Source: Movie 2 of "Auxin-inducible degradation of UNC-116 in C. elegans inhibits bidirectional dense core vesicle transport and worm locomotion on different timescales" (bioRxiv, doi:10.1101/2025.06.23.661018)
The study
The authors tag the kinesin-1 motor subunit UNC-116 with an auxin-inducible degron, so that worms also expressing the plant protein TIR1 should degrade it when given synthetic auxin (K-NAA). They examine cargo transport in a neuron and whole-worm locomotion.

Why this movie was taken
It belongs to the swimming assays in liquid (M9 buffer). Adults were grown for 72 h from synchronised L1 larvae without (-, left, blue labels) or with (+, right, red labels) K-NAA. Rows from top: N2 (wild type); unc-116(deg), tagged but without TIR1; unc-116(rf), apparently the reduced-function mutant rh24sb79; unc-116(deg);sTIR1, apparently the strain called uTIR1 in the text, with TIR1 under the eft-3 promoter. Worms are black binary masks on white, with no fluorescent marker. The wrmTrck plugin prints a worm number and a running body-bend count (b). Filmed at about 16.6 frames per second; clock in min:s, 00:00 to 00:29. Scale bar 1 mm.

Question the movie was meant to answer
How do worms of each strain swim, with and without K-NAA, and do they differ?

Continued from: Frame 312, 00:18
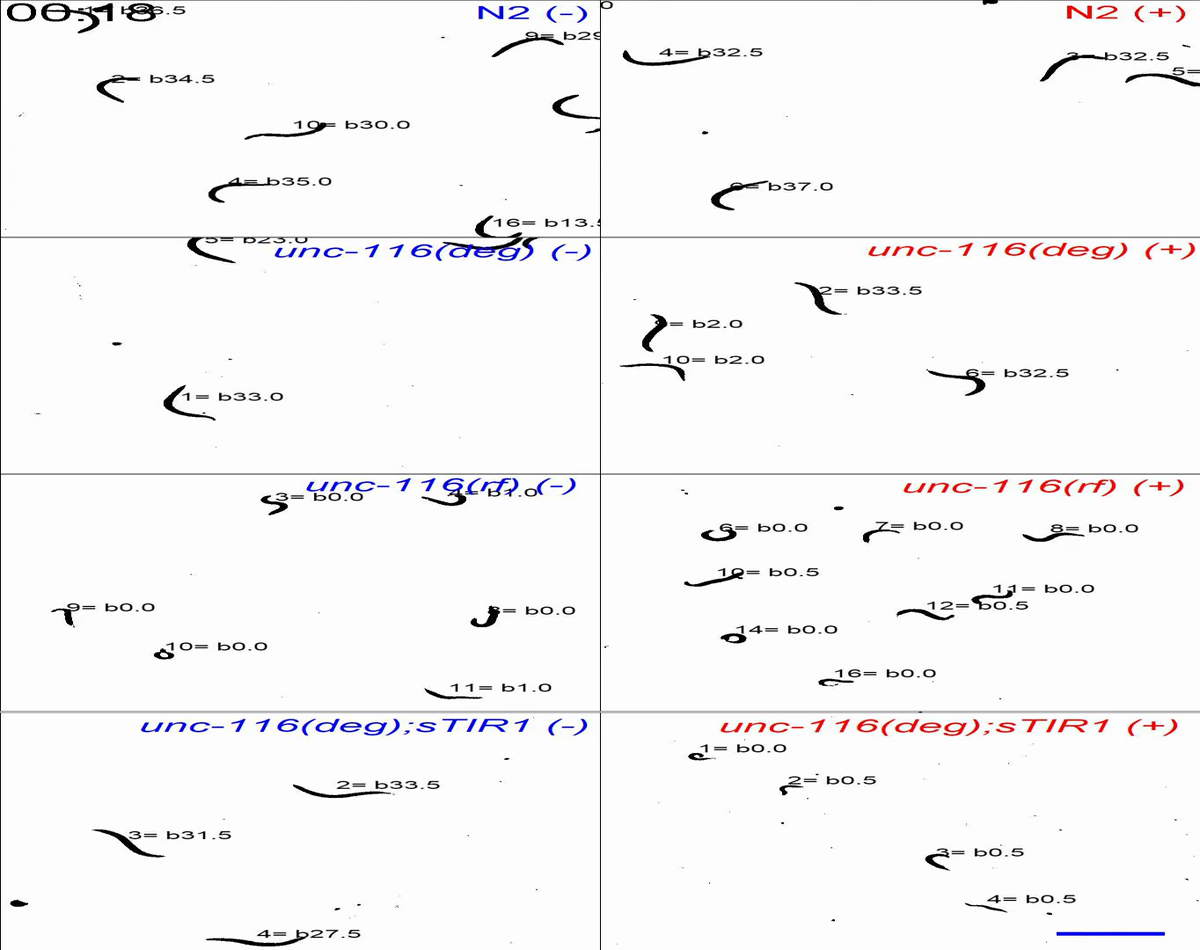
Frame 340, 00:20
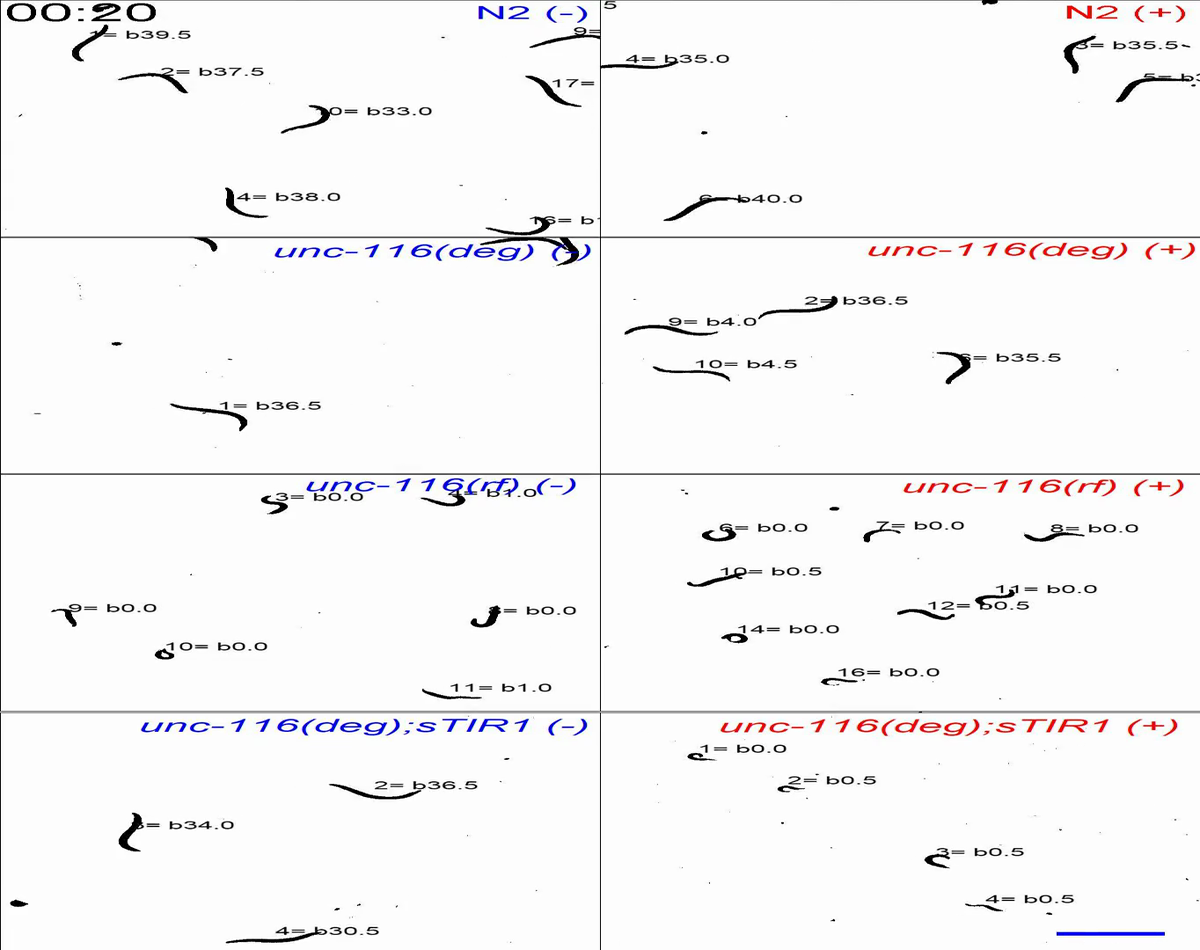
The motor circuit still sustains full-rate swimming after 20 seconds wherever kinesin-1 should be working. Over roughly 1.6 s, clearly readable wild-type worms gain 2.5-3 counts and tag-only worms 2-3.5, still close to two cycles per second, so nerve and muscle show no fatigue with or without K-NAA. The tag-only worm gaining just 2 is K-NAA-treated: it curls into a near-closed loop, holds its count for about half a second, then unrolls within about 0.3 s. Brief deep curls thus also occur with auxin, as part of normal behaviour.

All three untreated TIR1 worms gain 2.5-3. Their totals, 30.5-36.5, sit low beside most long-tracked controls at 35-40, but current rates match, so any auxin-independent degradation costs little.

No kinesin-1-impaired worm gains a count. The treated TIR1 worm that has just reversed folds further into its new hook, so the switch was a sustained bend and not a flicker, while another treated worm slowly kinks its arch. The unc-116(rf) worms barely shift. Slow contraction continues without producing rapid alternation.

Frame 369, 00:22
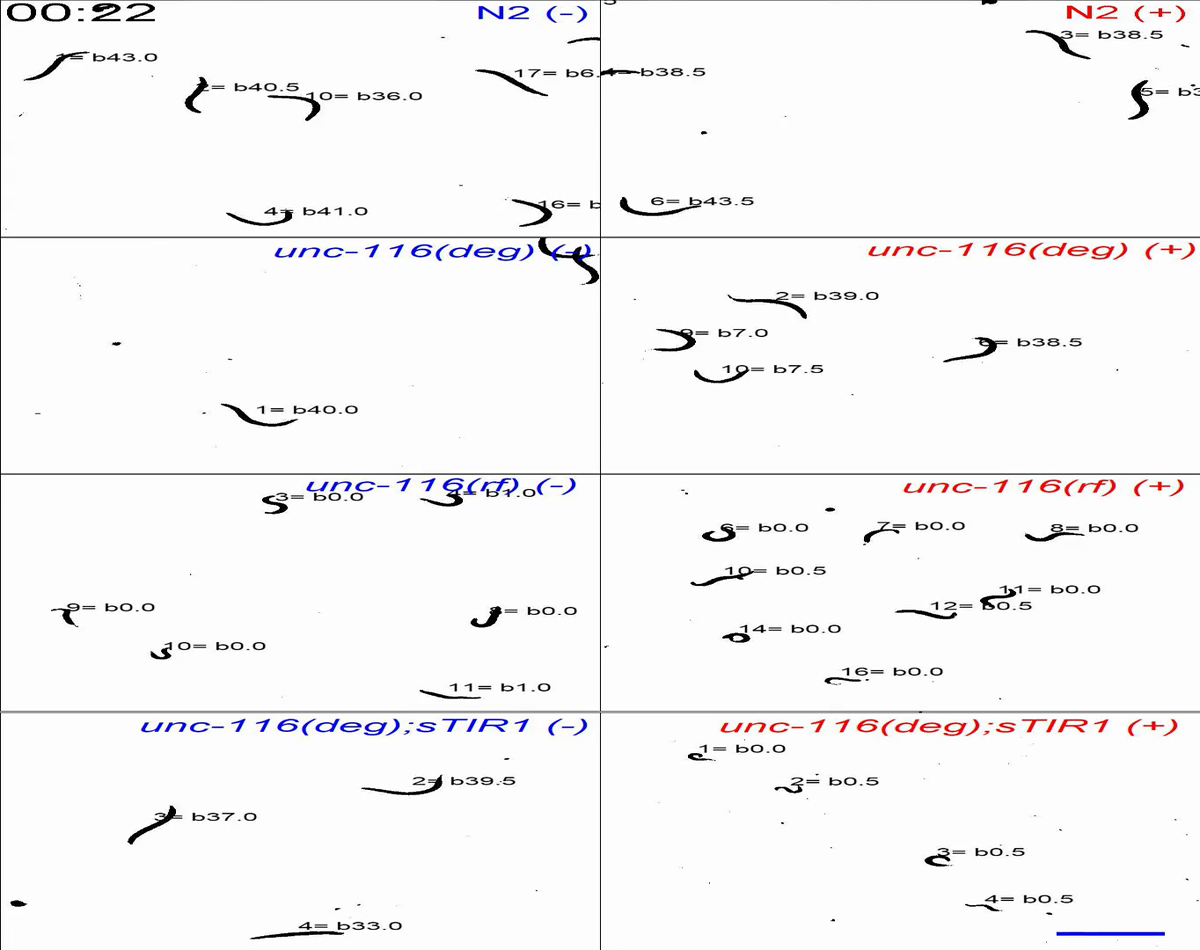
A kinesin-1 mutant can slowly release even a tight coil. An untreated unc-116(rf) worm that had stayed curled nearly into a ring loosens into an open hook over this interval, gaining no count and forming no opposite bend; it is the second ringed mutant to open. Wild-type worms opened similar curls within about 0.3 s and then went on alternating. The coil is therefore not a fixed contracture; its inner-side muscle probably relaxes, or the opposite side pulls weakly, without the quick handover that makes a stroke. A treated unc-116(rf) worm also flattens slightly, and the other mutants hold their curves.

The slowly alternating K-NAA-treated TIR1 worm leaves its hook and passes again through an S as one end bends back towards the other side; a neighbour tightens its curl. Neither gains a count, so the score misses movement that is ordered but very slow.

Where kinesin-1 should be working, wild-type worms gain 3-3.5 counts in about 1.7 s and tag-only worms 2.5-3.5, regardless of K-NAA. Untreated TIR1 worms gain 2.5-3, still close to controls, though the lowest lies partly outside the field.

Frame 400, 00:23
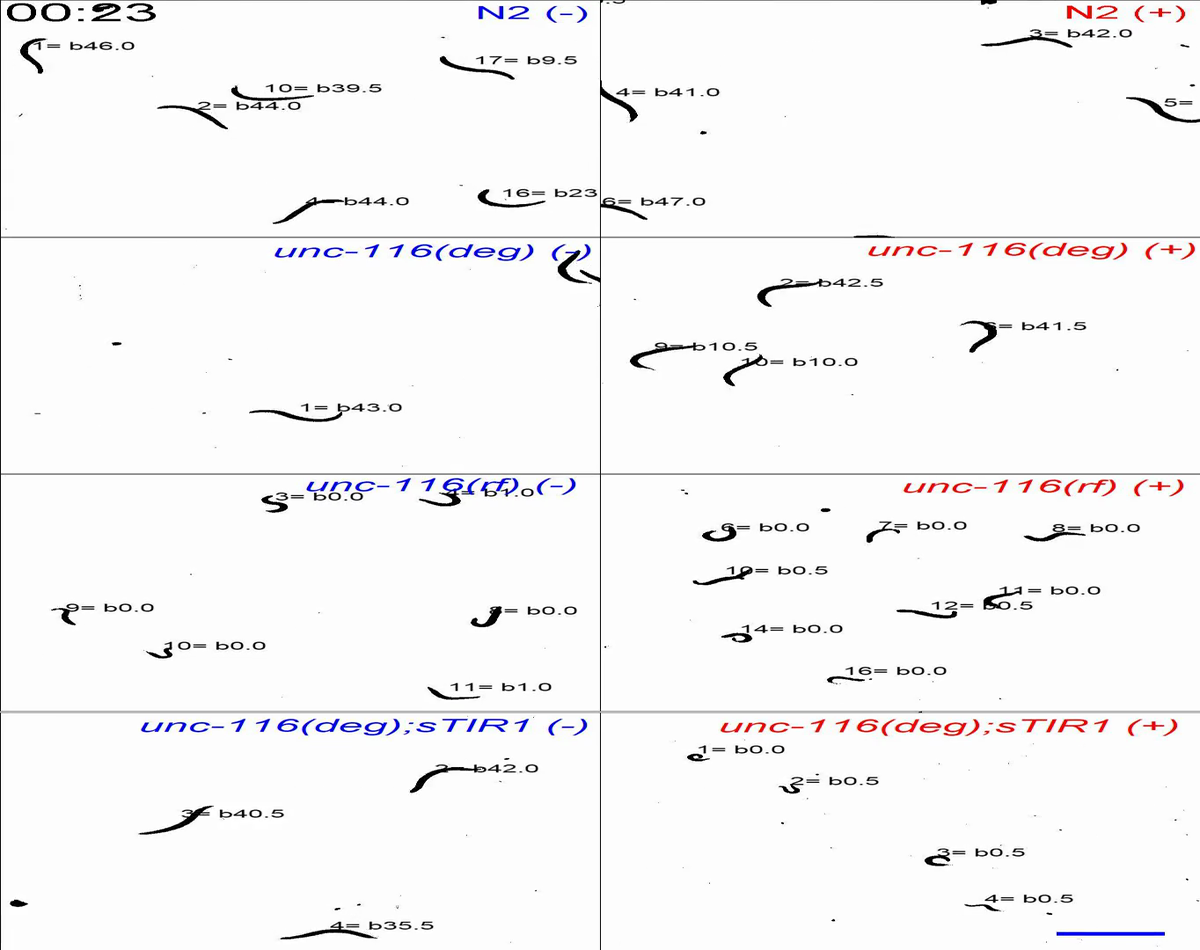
The motor circuit keeps its fast alternation wherever kinesin-1 should be working. In just under two seconds, clearly readable untreated wild-type worms gain 3-3.5 counts and tag-only worms 2.5-3.5, with no consistent effect of K-NAA. One untreated wild-type worm curls into a nearly closed loop and opens again within about 0.3 s, another brief deep bend that does not stop the rhythm. Untreated TIR1 worms gain 2.5, 2.5 and 3.5, largely overlapping controls, so any auxin-independent loss of kinesin-1 still costs little.

No kinesin-1-impaired worm gains a count. The slowly alternating K-NAA-treated TIR1 worm settles into a bend back on the side it used first, its fourth visible change of side, and another treated worm tightens its curl. The flattest untreated unc-116(rf) worm bends one end into a shallow hook, opposite to the arch it began with, so it too has made one reversal, spread over many seconds. A treated, ring-like mutant loosens slightly. Muscle on both sides still contracts after more than 20 s in liquid, consistent with poorly timed or weak drive, though impaired muscle cannot be excluded.

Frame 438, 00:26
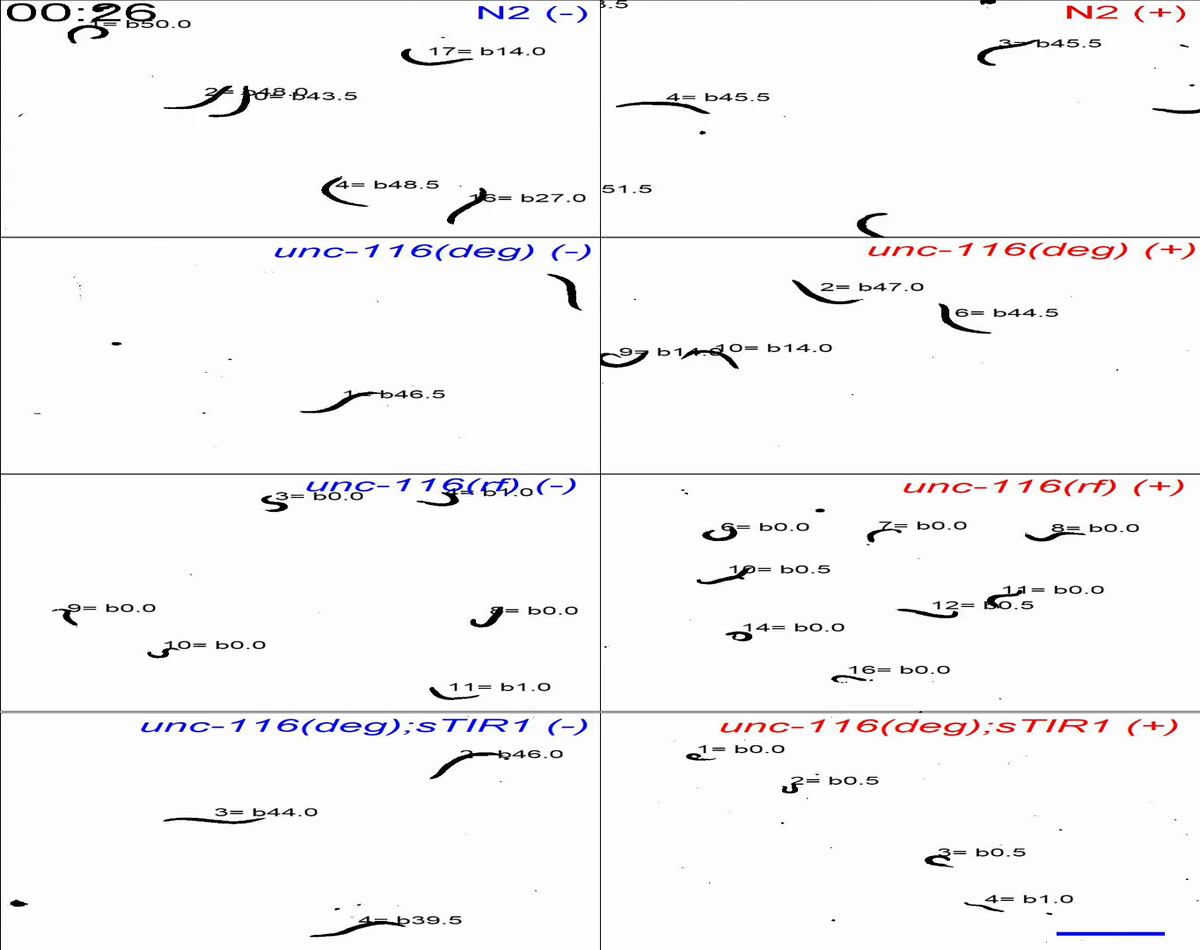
The motor circuit still drives undiminished alternation near the end of the recording wherever kinesin-1 should be working. In roughly 2.3 s, readable wild-type worms gain 3.5-4.5 counts and tag-only worms 3-4.5, with no clear effect of K-NAA. Untreated TIR1 worms gain 3.5-4, within that range. Their lowest total, 39.5, includes the earlier lull, so any auxin-independent degradation has little effect on sustained swimming.

Kinesin-1-impaired worms remain active only slowly. The shallowest K-NAA-treated TIR1 worm gradually flattens its arched end and reaches 1.0, without a clear opposite bend, so this count looks more like relaxation or a weak reversal than a stroke. The slowly alternating one draws its bend into a deeper hook on the same side. Among the unc-116(rf) worms, one untreated animal slowly rounds its hook, while most keep their curves and none gains a count. About 26 s have produced no swimming rhythm at a normal rate: one treated worm has alternated with a period of ten seconds or more, and the others have reversed once at most. This fits weak or slowly alternating drive, impaired muscle, or both.

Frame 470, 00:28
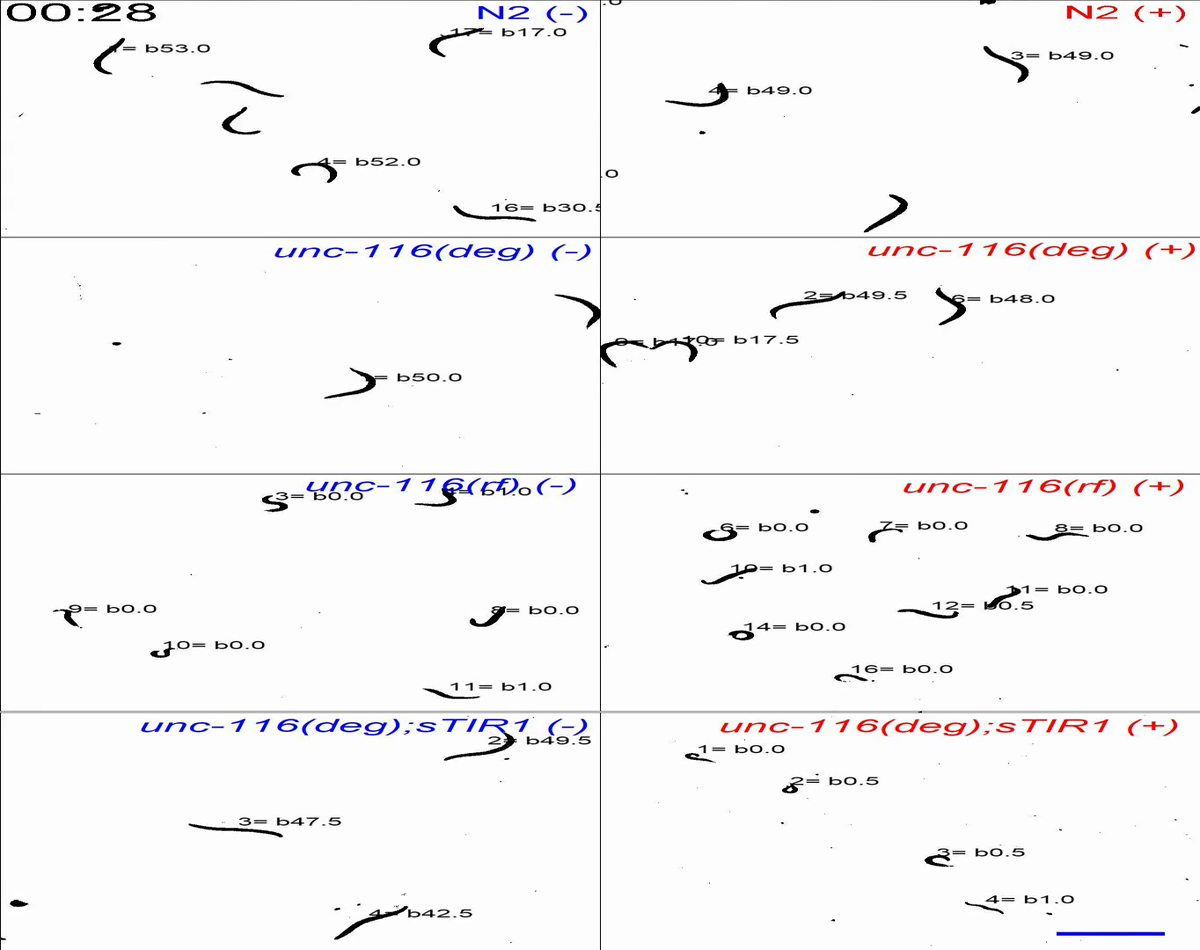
The motor circuit sustains its rhythm to nearly the end wherever kinesin-1 should be working. In just under two seconds, readable wild-type worms gain 3-3.5 counts and tag-only worms 2.5-3.5. The lowest gain belongs to a treated tag-only worm that briefly curls into a loop, then reopens and resumes beating. Untreated TIR1 worms gain 3-3.5, matching controls, although their totals of 42.5-49.5 remain slightly low beside 48-53 for long-tracked controls.

K-NAA-treated TIR1 worms gain nothing. The slowly alternating one tightens back into a small ring like the one it made at three seconds, closing about two full cycles in 25 s, while another partly uncurls. Among the unc-116(rf) worms, one untreated animal slowly flattens its hook, a treated one unfolds much of its S, and another treated one reaches 1.0 as its shallow dip becomes a slight S, a weak partial reversal at most.

After 28 s, neither impaired group exceeds 1.0. Counts understate their slow bending, but the loss of swimming is real. It appears with tag, TIR1 and K-NAA combined, as expected from kinesin-1 loss, and resembles the mutant. Because exposure spanned development, faulty circuit assembly, ongoing transport failure and muscle impairment all remain possible causes.

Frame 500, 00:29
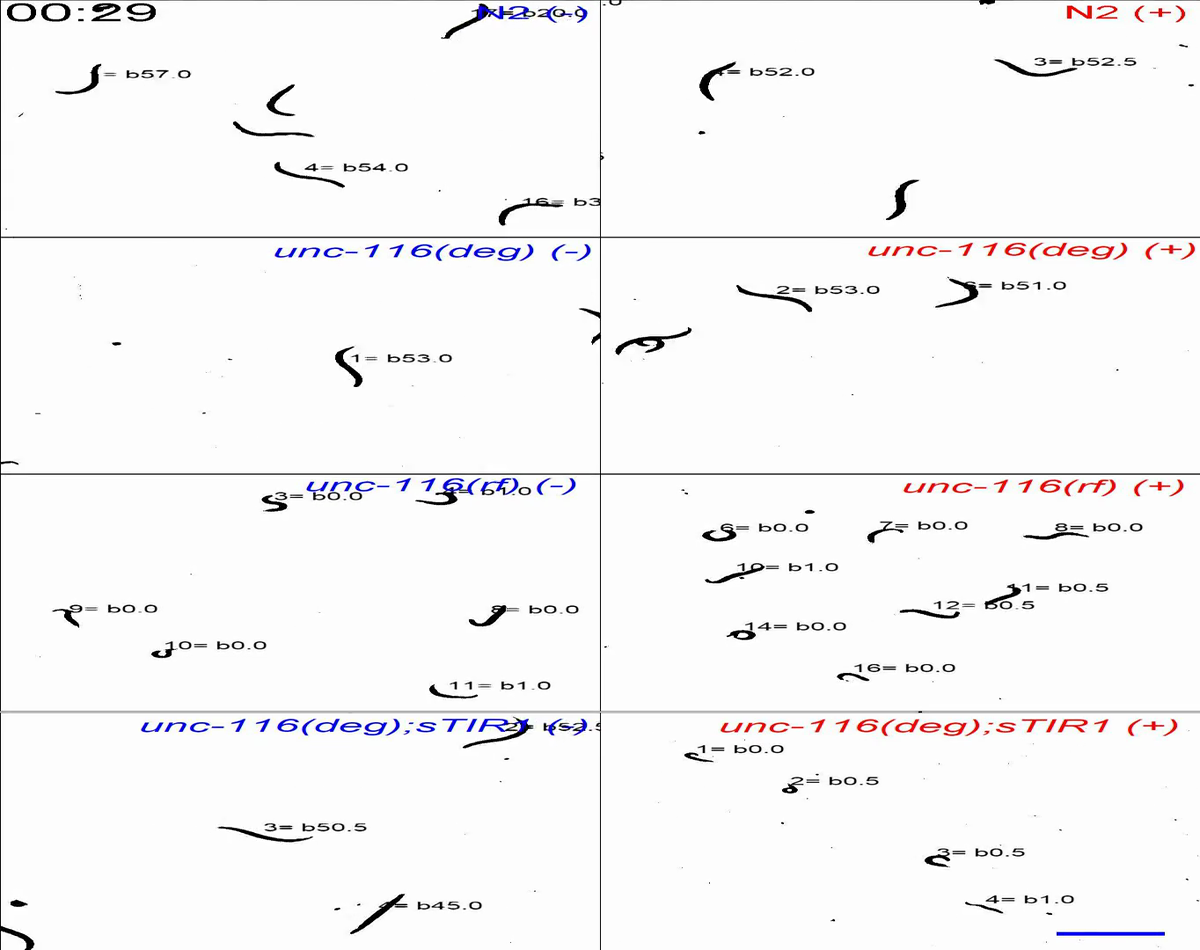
The motor circuit ends the recording at the pace it began, wherever kinesin-1 should be working. In about 1.8 s, readable wild-type worms gain 2-4 counts and tag-only worms 3-3.5; the lowest wild-type worm pauses its count during a deep curl, then reopens. Two treated tag-only worms tangle and lose their counts but keep bending. Long-tracked controls finish at 51-57 counts, near 1.8 cycles per second. Untreated TIR1 worms gain 2.5-3 and finish at 45-52.5, so a small auxin-independent cost remains possible.

K-NAA-treated TIR1 worms barely move. One untreated unc-116(rf) worm slowly deepens a hook, and a treated one slightly loosens its bend for its 0.5 gain. Both impaired groups finish at 1.0 or less.

Neither K-NAA with the tag nor TIR1 with the tag stops swimming; all three together do. Resemblance to the mutant supports kinesin-1 loss as the cause, though the movie shows no protein level and cannot separate neuronal, muscle or developmental contributions.

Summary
Swimming depends on motor neurons that contract muscle on one side while relaxing the other, then switch. Kinesin-1 probably supports this by supplying axons and dendrites with mitochondria and synaptic cargo. At 00:00, posture and growth already differ: unc-116(rf) worms are short and often hooked or coiled, and most K-NAA-treated TIR1 worms are very small. By 00:02, wild-type, tag-only and untreated TIR1 worms alternate deep bends at about two cycles per second, and they sustain this without fatigue. S shapes around 00:08 show the new bend spreading along the body. Brief tight curls (00:12-00:13, 00:17-00:18) open within about 0.3 s and the rhythm resumes. By 00:29, long-tracked controls reach 51-57 counts and untreated TIR1 worms 45-52.5. Treated TIR1 and unc-116(rf) worms finish at 1.0 or less, but they are not paralysed. All four treated TIR1 worms reverse their bend at least once, over seconds, and one alternates through about two full cycles between 00:03 and 00:28. Several mutants reverse once or slowly open a coil.

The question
The movie answers clearly that the strains swim differently. Wild-type and tag-only worms swim equally well with or without K-NAA, and untreated TIR1 worms nearly as well. Tag, TIR1 and K-NAA together almost abolish swimming, as does unc-116(rf) regardless of K-NAA, which agrees with earlier work on that mutant (PMC11423817). The divergence shows at 00:02, and the counts at 00:08, 00:14, 00:20 and 00:29 confirm it. Why they differ is only partly answered: resemblance to the mutant supports kinesin-1 loss, but no protein level is shown, only four treated TIR1 worms are followed, and no untagged TIR1 worms receive K-NAA. This movie alone cannot separate nerve, muscle and developmental causes.

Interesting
1. Alternation is slowed more than erased. One treated TIR1 worm rings (00:03), hooks the other way (00:08), returns (00:13), reverses again (00:18) and rings once more (00:28): about 12 s per cycle against roughly half a second in controls, with S-shaped handovers between. I am sure of the movement, not the cause. Weak cross-inhibition is one candidate, since worms lacking GABA transmission swim slowly (PMC7986531). The body-bend count misses such bends; curvature traces and calcium imaging of dorsal and ventral muscle would test this.

2. Treated TIR1 worms average smaller than unc-116(rf) worms, though the largest overlaps them. Slow growth probably does not explain lost swimming: in a companion recording from the same study, worms treated for only 24 h look near-normal in size, yet most swim poorly, including those with TIR1 in neurons only. That points to a continuing neuronal need, without excluding muscle. Rescue in neurons or muscle alone would test it.

3. Untreated TIR1 worms finish slightly low, and one lulls around 00:13. Auxin-independent degradation, known for eft-3-driven TIR1 (PMC7252403), could cause this, but three worms, one partly out of field, cannot show it. Compare UNC-116 levels and swimming in many tag-only and untreated TIR1 worms.

